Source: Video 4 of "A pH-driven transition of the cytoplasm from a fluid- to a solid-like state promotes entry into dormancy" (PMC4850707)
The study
The authors ask how the physical properties of the cytoplasm change when cells run out of energy. They work mainly with yeasts, using particle tracking, mechanical measurements and imaging of cells without their walls.

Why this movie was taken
It is part of the tests of mechanical stability in fission yeast (Schizosaccharomyces pombe, wild type L972), whose rod shape is supported by a cell wall. Enzymes that digest the wall were added immediately before recording, according to the caption. Left panel: control cells in EMM5 medium with glucose. Right panel: cells in EMM5 without glucose, with 20 mM 2-deoxyglucose (blocks glycolysis) and 10 µM antimycin A (blocks mitochondrial respiration). Both contain 1 M sorbitol as osmotic support. Cells are stuck to a coated glass bottom. Brightfield, 20x objective, no fluorescent marker. The printed clock runs from 00:00 to 04:00, probably hours:minutes; the unit is not stated. No scale bar. The panels carry no condition labels; the layout comes from the caption.

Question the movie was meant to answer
What happens to cell shape while the wall is digested, and does it differ between the two conditions?

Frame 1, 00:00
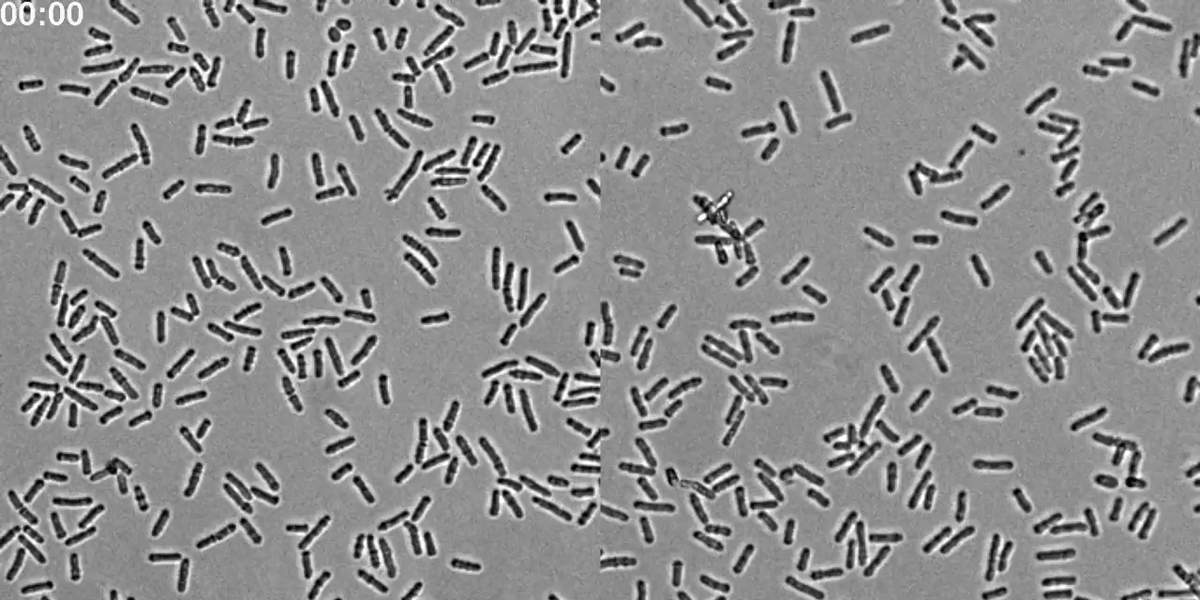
Each fission yeast cell is a rod because its wall, a stiff mesh of glucans and galactomannan, holds it in that shape. Normally turgor presses the plasma membrane against this wall, and polarised growth adds new wall at the tips until the cell divides at a central septum. The membrane and cytoskeleton alone are not known to hold a rod against surface tension, so a fluid cell body stripped of its wall should round into a spheroplast. The enzymes now attacking the glucans therefore test the cytoplasm itself: if it flows, the cell should round up; if it behaves like a solid, the rod could outlast its wall. Sorbitol balances the osmotic pressure so that naked cells are less likely to burst. The glucose-fed cells can make ATP, while 2-deoxyglucose and antimycin A should have depleted it in the others.

At this moment digestion has barely begun, and the walls still set the shape: nearly all cells in both populations are straight rods with blunt ends, and some fed cells carry a mid-cell band, probably a septum. A touching pair of small oval bodies already lies among the fed cells, so not every round form can be blamed on the enzymes. The starved cells look dark and intact, apart from a few odd ones in a bright clump and one short, plump oval. Energy depletion alone has thus not visibly changed the rod form, so both populations start from comparable shapes.

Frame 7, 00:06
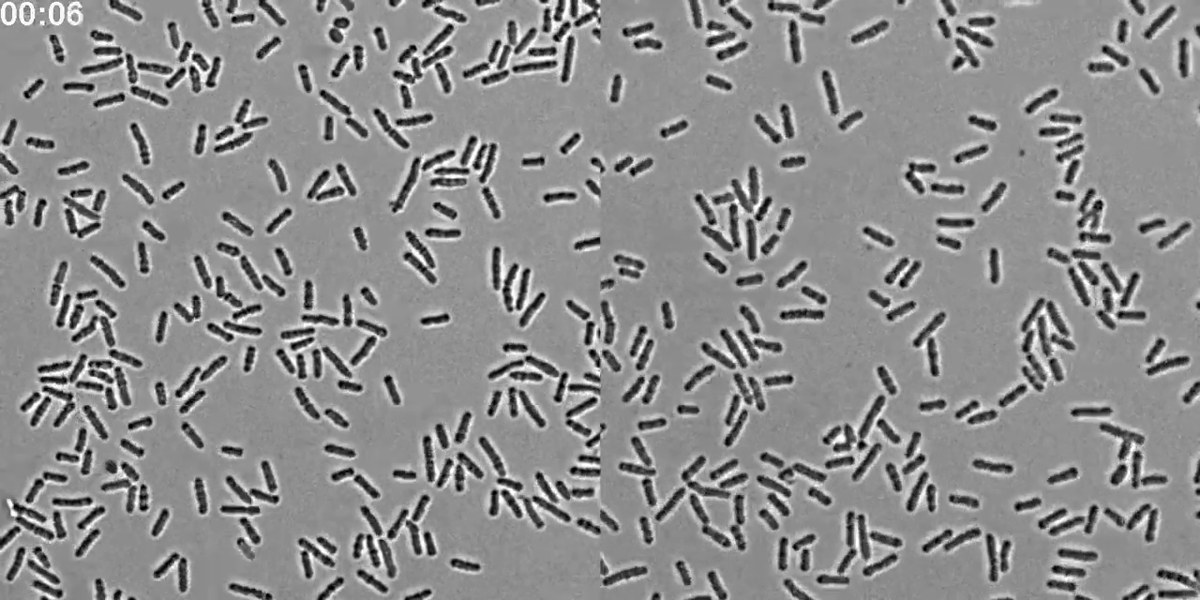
The walls still carry the load in both populations: after six clock units, glucose-fed and energy-depleted cells alike remain straight rods with blunt ends, and none has clearly swollen, bulged or rounded. The enzymes have probably begun cutting glucans, but a cross-linked, layered mesh can lose many bonds before it stops holding shape. This lag therefore says nothing yet about whether either cytoplasm is fluid or solid.

Whole cells do move, pivoting and sliding apart without changing shape, most likely because some are only loosely attached and pushed by settling or by flow after the enzymes were added. The bright clump among the starved cells spreads into ordinary dark rods by about 00:04, so the earlier "odd" cells were probably intact ones stacked above the focal plane, not damaged ones. Fed cells show no obvious elongation, as expected if the clock reads minutes, since fission yeast takes hours to complete a cycle.

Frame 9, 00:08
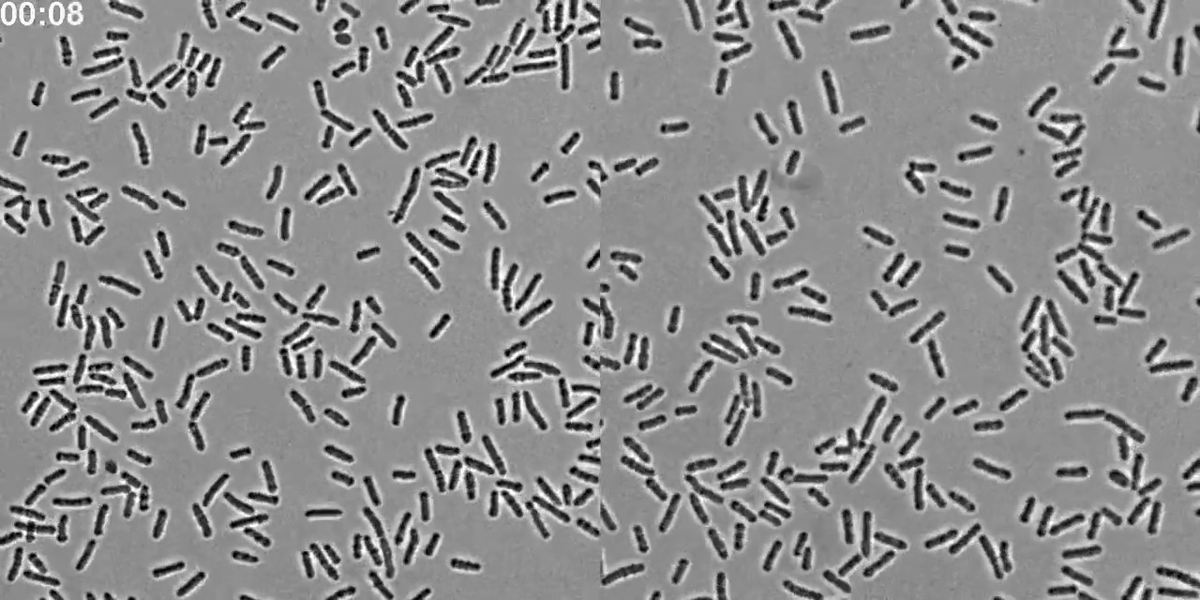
The walls of both populations still bear the load: glucose-fed and energy-depleted cells alike keep their straight sides, blunt ends and width, with no general swelling or rounding. The lag before the wall fails therefore continues, and neither cytoplasm has yet been tested.

The cells turn as rigid bodies. Some swing by a large angle between frames while close neighbours barely move, so a uniform drift cannot explain it. Fission yeast has no motility organelle, and the energy-depleted cells pivot about as freely as the fed ones, so the motion is most likely passive: thermal jostling and local flow acting on cells held loosely or at one point. Blurred bodies passing briefly through both fields are probably unattached cells still settling.

Among the starved cells, a small body in a crowded group now looks round. It is too small to be clearly a rounded-up rod, and may be a short cell tipped on end, so I would not count it as a spheroplast.

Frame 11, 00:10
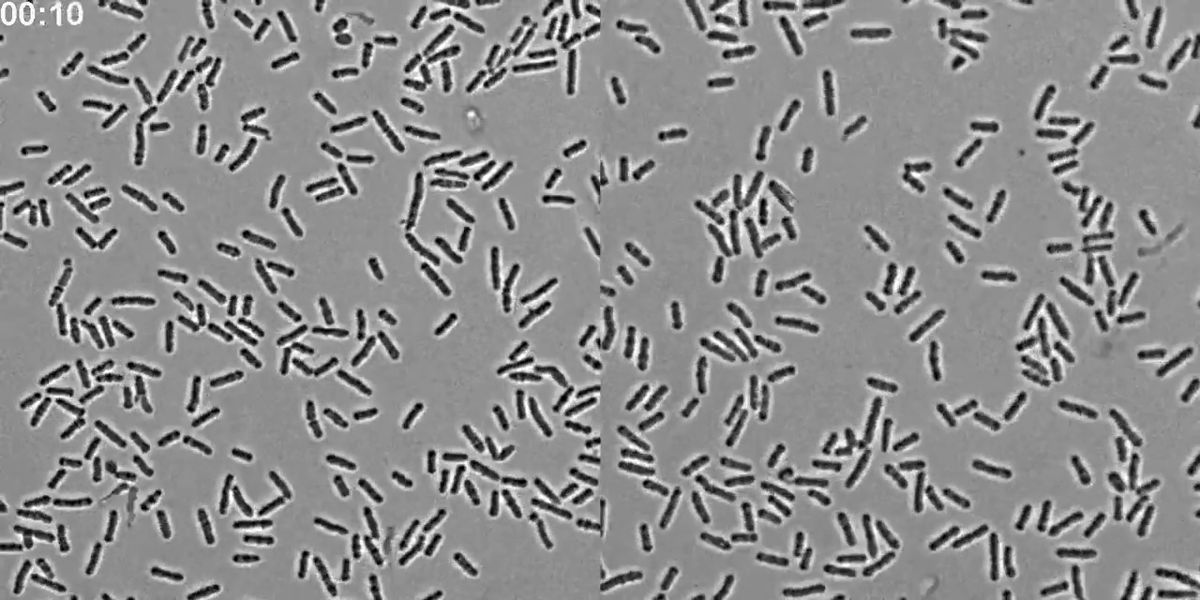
The walls still hold nearly every cell in both populations as a straight rod, so neither cytoplasm has been broadly tested. The first possible failures now appear, however. Within a crowded fed group, two bodies have become pale, thin and ragged; one was already a paler rod. Among the starved cells, one intact rod gives way within one clock unit to a faint, crooked shape beside its unchanged neighbour.

Loss of contrast suggests lysis: once enzymes open a weak spot, cytoplasm could leak out, leaving a ghost that refracts light less. Loose cells caught out of focus or moving could look similar, so persistence must decide. With so few candidates, in both conditions, this says nothing about energy.

Small round bodies also lie among the fed cells, unchanged across the interval, which further weakens any reading of the starved one as a spheroplast. Most other changes are rigid pivoting. One fed cell looks kinked at its middle, possibly daughters separating at a septum.

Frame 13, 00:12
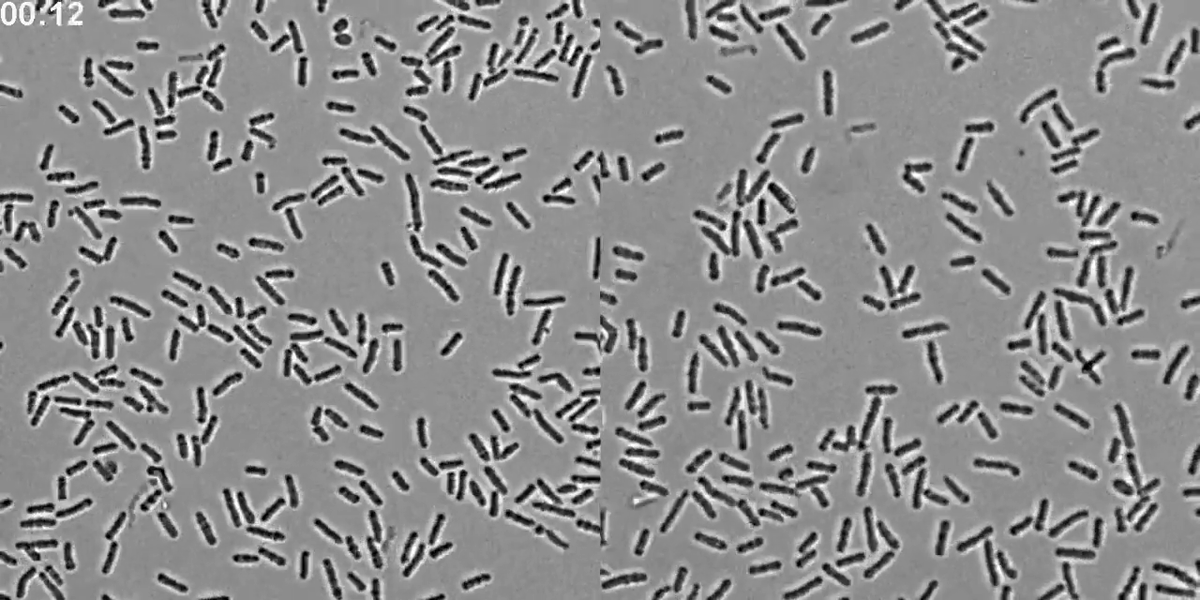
A few fed cells may now be releasing cytoplasm through weakened poles, though most walls in both populations still hold rods. In one fed cell, which already had a small round body at its tip at 00:10, the rod behind it grows paler and breaks into separate segments. A second fed rod gains a similar knob at one end and grows slimmer. Enzymes opening a thin spot would let a fluid cytoplasm squeeze out and round up there.

The starved cells also begin to change shape, but in a different way. About a dozen of the hundred or so that can be followed lengthen by more than 8% in a single clock unit while becoming slimmer; one straight rod grows by a fifth and acquires a kinked end. Sudden lengthening without growth suggests that these cell bodies are starting to slide out of opened walls, as rods rather than as drops. Fed rods almost never lengthen like this.

The faint, crooked starved body persists and thins, which supports an emptied cell or wall over a passing blur, and other pale, elongated remnants appear. A dark cross among the starved cells is probably a settling cell landing across another.

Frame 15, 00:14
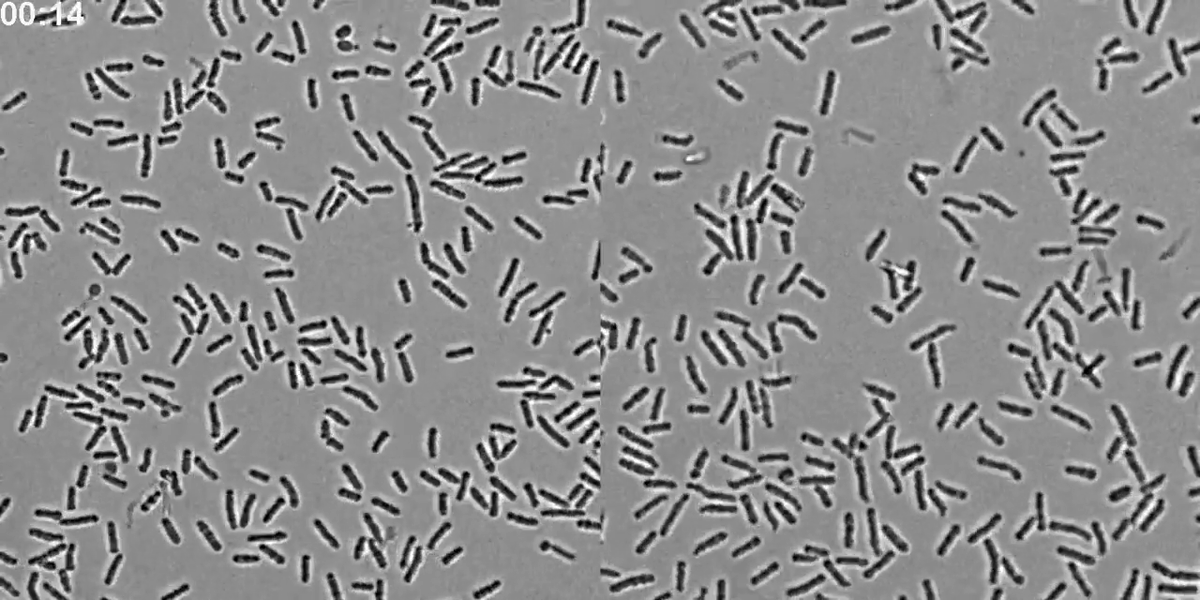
At least one glucose-fed cell now appears to have squeezed its cytoplasm out of its wall. The body at its tip swells into a smooth sphere wider than the rod, mostly within one clock unit, while the rod behind it collapses to a thin, pale thread. This supports cytoplasm escaping through a weakened pole, and makes a neighbour merely touching the tip unlikely. Rounding means the contents could flow under membrane tension, pushed by whatever turgor remains in sorbitol. The dark segment beyond the thread keeps its shape, so it is probably a separate cell or a sister behind a septum. Two other fed rods carry small knobs that grow little.

The starved cells change most in this interval, yet none clearly rounds. Eighteen of about a hundred followed rods lengthen abruptly, at different moments, and many turn slimmer with tapered, hooked or kinked ends. One short rod goes from straight to hooked in one clock unit, then shows a faint, pale stub behind its other end, as a cell leaving its wall through one pole would. What emerges is a thin rod, where the fed cell gave a sphere. Some pale remnants persist and another elongated one appears; they may be lysed cells or cast-off walls. The bright clump there is probably a settling cell.

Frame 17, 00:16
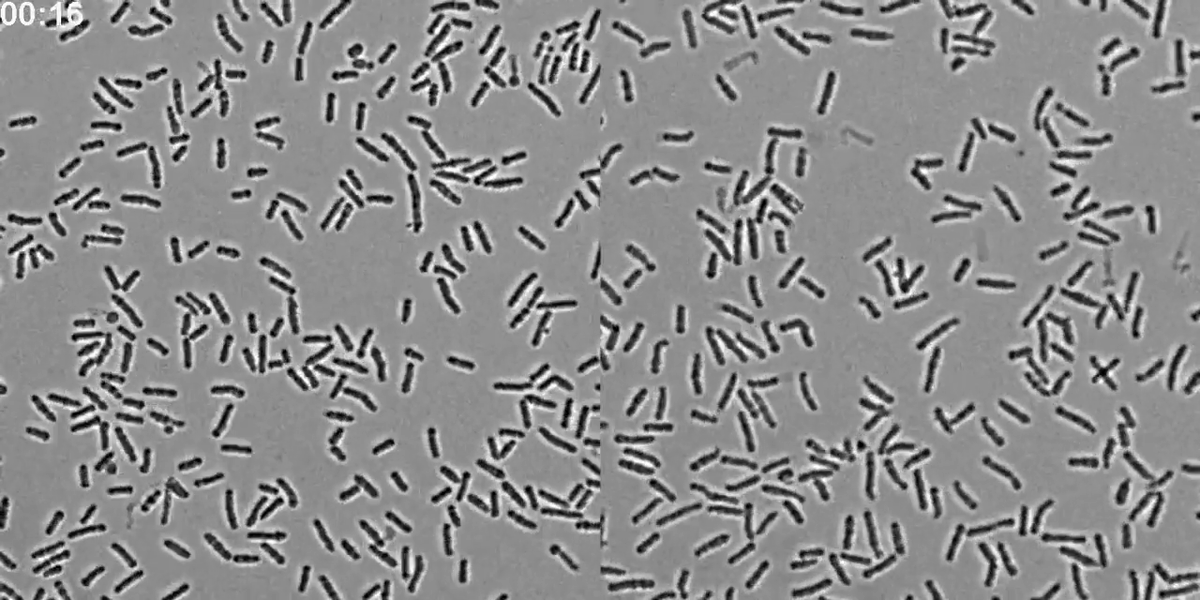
Most fed walls still hold, but the one clear fed spheroplast has passed its first test: it stays round and dark, with no further obvious swelling. Its membrane is therefore probably still sealed around the escaped cytoplasm, with sorbitol limiting water entry. The pale thread swings round with it, as a collapsed, empty wall still tethered at the exit hole would. The dark segment that lay beyond the thread has turned independently, which supports its being a separate cell. Two fed rods keep tip knobs that hardly grow, so an opening may stay too small for the cytoplasm to escape quickly. Elsewhere, a pale fed rod appears to end in a small round body, possibly a second escape.

Among the starved cells, more rods lengthen and slim abruptly, and a growing minority is bent. The hooked rod keeps both its hook and the pale stub behind it instead of relaxing into a straight or round body, which is what an elastic or solid-like interior would do once pushed out of shape. A wall still gripping most of the cell could also hold it. Several pale, elongated remnants persist in place, and the bright clump resolves into intact rods, confirming settling. No starved rod clearly rounds.

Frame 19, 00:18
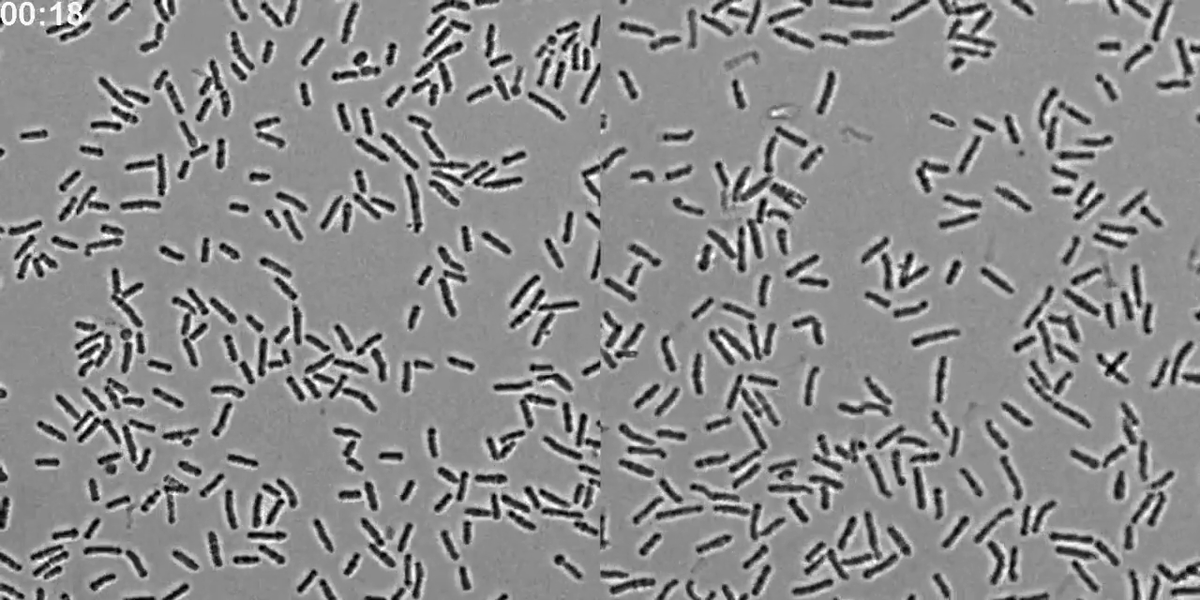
Fed cells still give the only convincing rounding, and it remains rare, so their wall digestion is still patchy. The round bodies among them persist, and another small dark one lies beside a rod in a crowded group, perhaps cytoplasm emerging through a weakened pole. The tip knob on one isolated fed rod stays small, as if the surrounding wall still confines the rest of the cell.

The wave of abrupt lengthening among the starved cells is dying down, and it leaves slimmer, less regular rods: nearly half are now narrower than almost any were at the start, while their projected area has hardly changed. The cell bodies have thus been redistributed into a longer, thinner shape rather than inflated, as expected of rods working their way out of loosened walls. One short cell, plump from the beginning, is distinctly broader at one end and tapered at the other. It keeps that outline while turning, so it may be partly emerged, or simply misshapen; it does not round.

Nearby faint, elongated remnants fade slightly without rounding, consistent with emptied walls. A bright body crossing the field is probably a cell still settling. The two populations are already parting in shape, though few cells in either are clearly wall-free.

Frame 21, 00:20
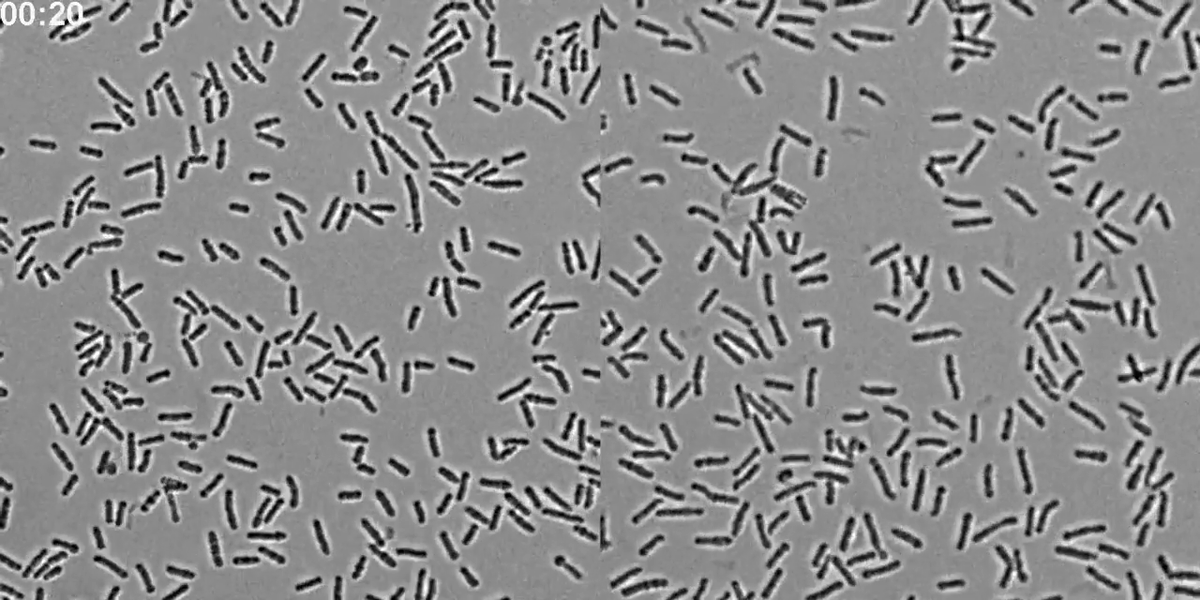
Most fed cells are still walled rods, but the starved population no longer has the straight, blunt outlines it started with, so its walls have probably begun to let go. Among the fed cells, the clear spheroplast stays round, dark and about the same size, so its membrane has probably stayed sealed. A smaller round body in a crowded fed group shifts without losing its shape, while the isolated rod's tip knob barely grows.

Very few starved rods lengthen abruptly now. The changes made since 00:10 persist: slim rods with kinked, hooked or tapered ends stay that way while they turn, and nearly a fifth are bent against about one in twenty fed rods. Lasting bends mean that nothing is pulling these cells straight or round, which fits a stiff interior, although attached wall could also hold them. The starved cell that was broad at one end looks like a short rod with more even sides as it turns, so it may have slimmed, or tilt may have changed its outline. No starved rod clearly rounds, and older remnants remain faint and elongated. The two crossed starved cells turn roughly together, as if stuck to each other.

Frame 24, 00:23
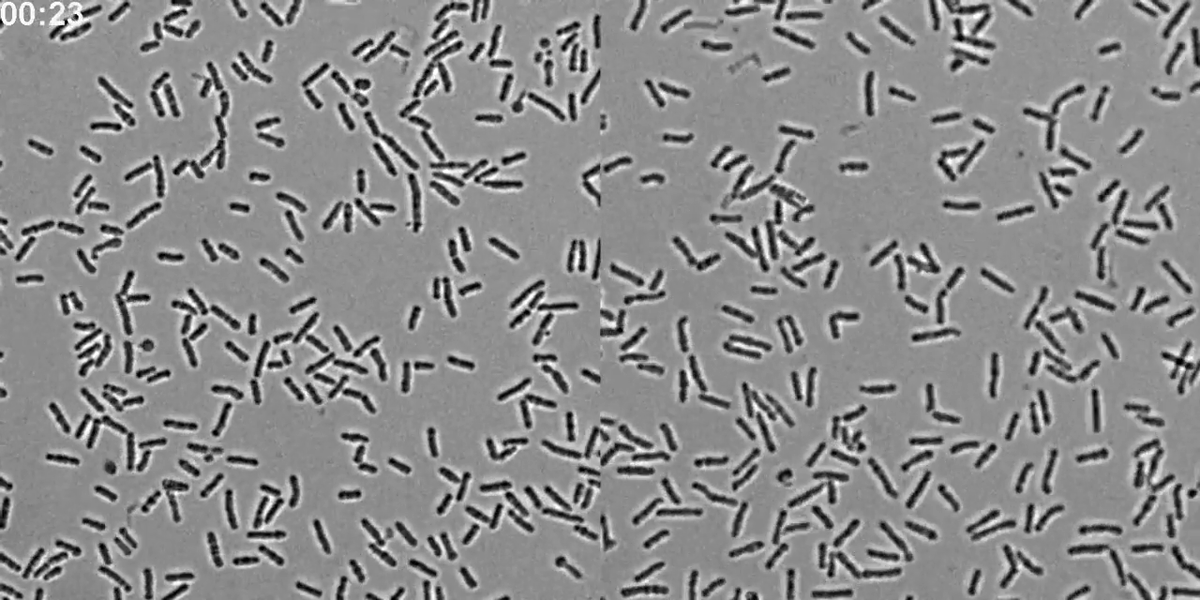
Individual fed cells are probably continuing to escape their walls, while most walls still hold. In a crowded fed group, an irregular dark body becomes compact and nearly round within about two clock units, and a small round body nearby stands out more clearly as it separates from its neighbours. Another fed rod now has a round body at its end, possibly cytoplasm emerging at a weakened pole, although contact with a drifting neighbour could look the same. Rounding of this kind fits fluid contents drawn into a sphere by membrane tension. The isolated rod's tip knob still hardly grows, although the whole cell has become somewhat shorter.

The starved cells have stopped lengthening and settle as slimmer rods, many irregular or bent, that now only pivot and slide. About two thirds are narrower than almost any were at 00:00. If they have largely left their walls, they hold this shape without them. Faint remnants stay elongated, as emptied walls should. One round body persists in a crowd and a small one appears near the edge; since no rod is seen turning into either, they could be cells on end. The starved population therefore cannot be called free of round forms, but the contrast in how cells change shape is already real.

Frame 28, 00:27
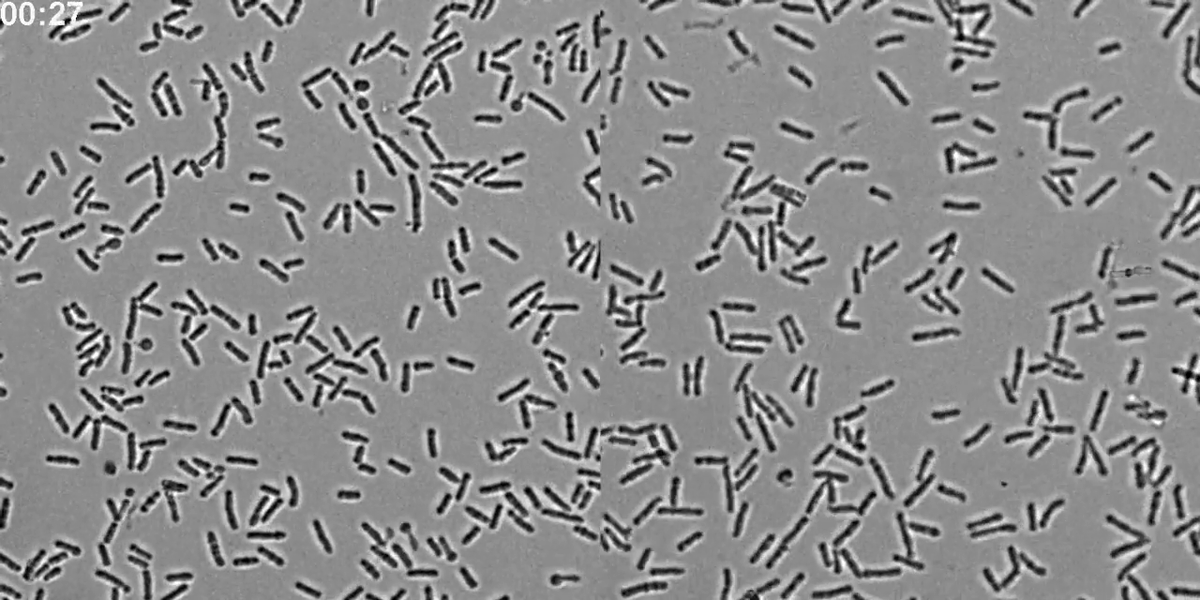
Fed cells are still leaving their walls one by one, and the escaped contents behave as sealed fluid drops. Beneath the dark spheroplast in the upper crowded group, a second body has become distinctly round, and the round body at another rod's end now stands out as a smooth sphere. It keeps that association across the interval, favouring emerging cytoplasm over a drifting neighbour. The isolated knobbed rod turns, and the part behind its knob looks shorter and paler. The cell has shortened by about a fifth since 00:14, beginning before it turned, so tilt alone does not explain this and its contents may be drawing toward the knob.

Starved cells keep their slim, often bent outlines while they slide and pivot, here more than most fed cells do, which probably reflects weaker attachment rather than cytoplasmic state. A pale, double-edged tube with a small dark core appears suddenly without a neighbouring rod being lost, so it probably drifted in already emptied; its shape is that of a vacated wall with a little material left inside. The bright clump over two rods is probably settling cells. No starved rod visibly rounds.

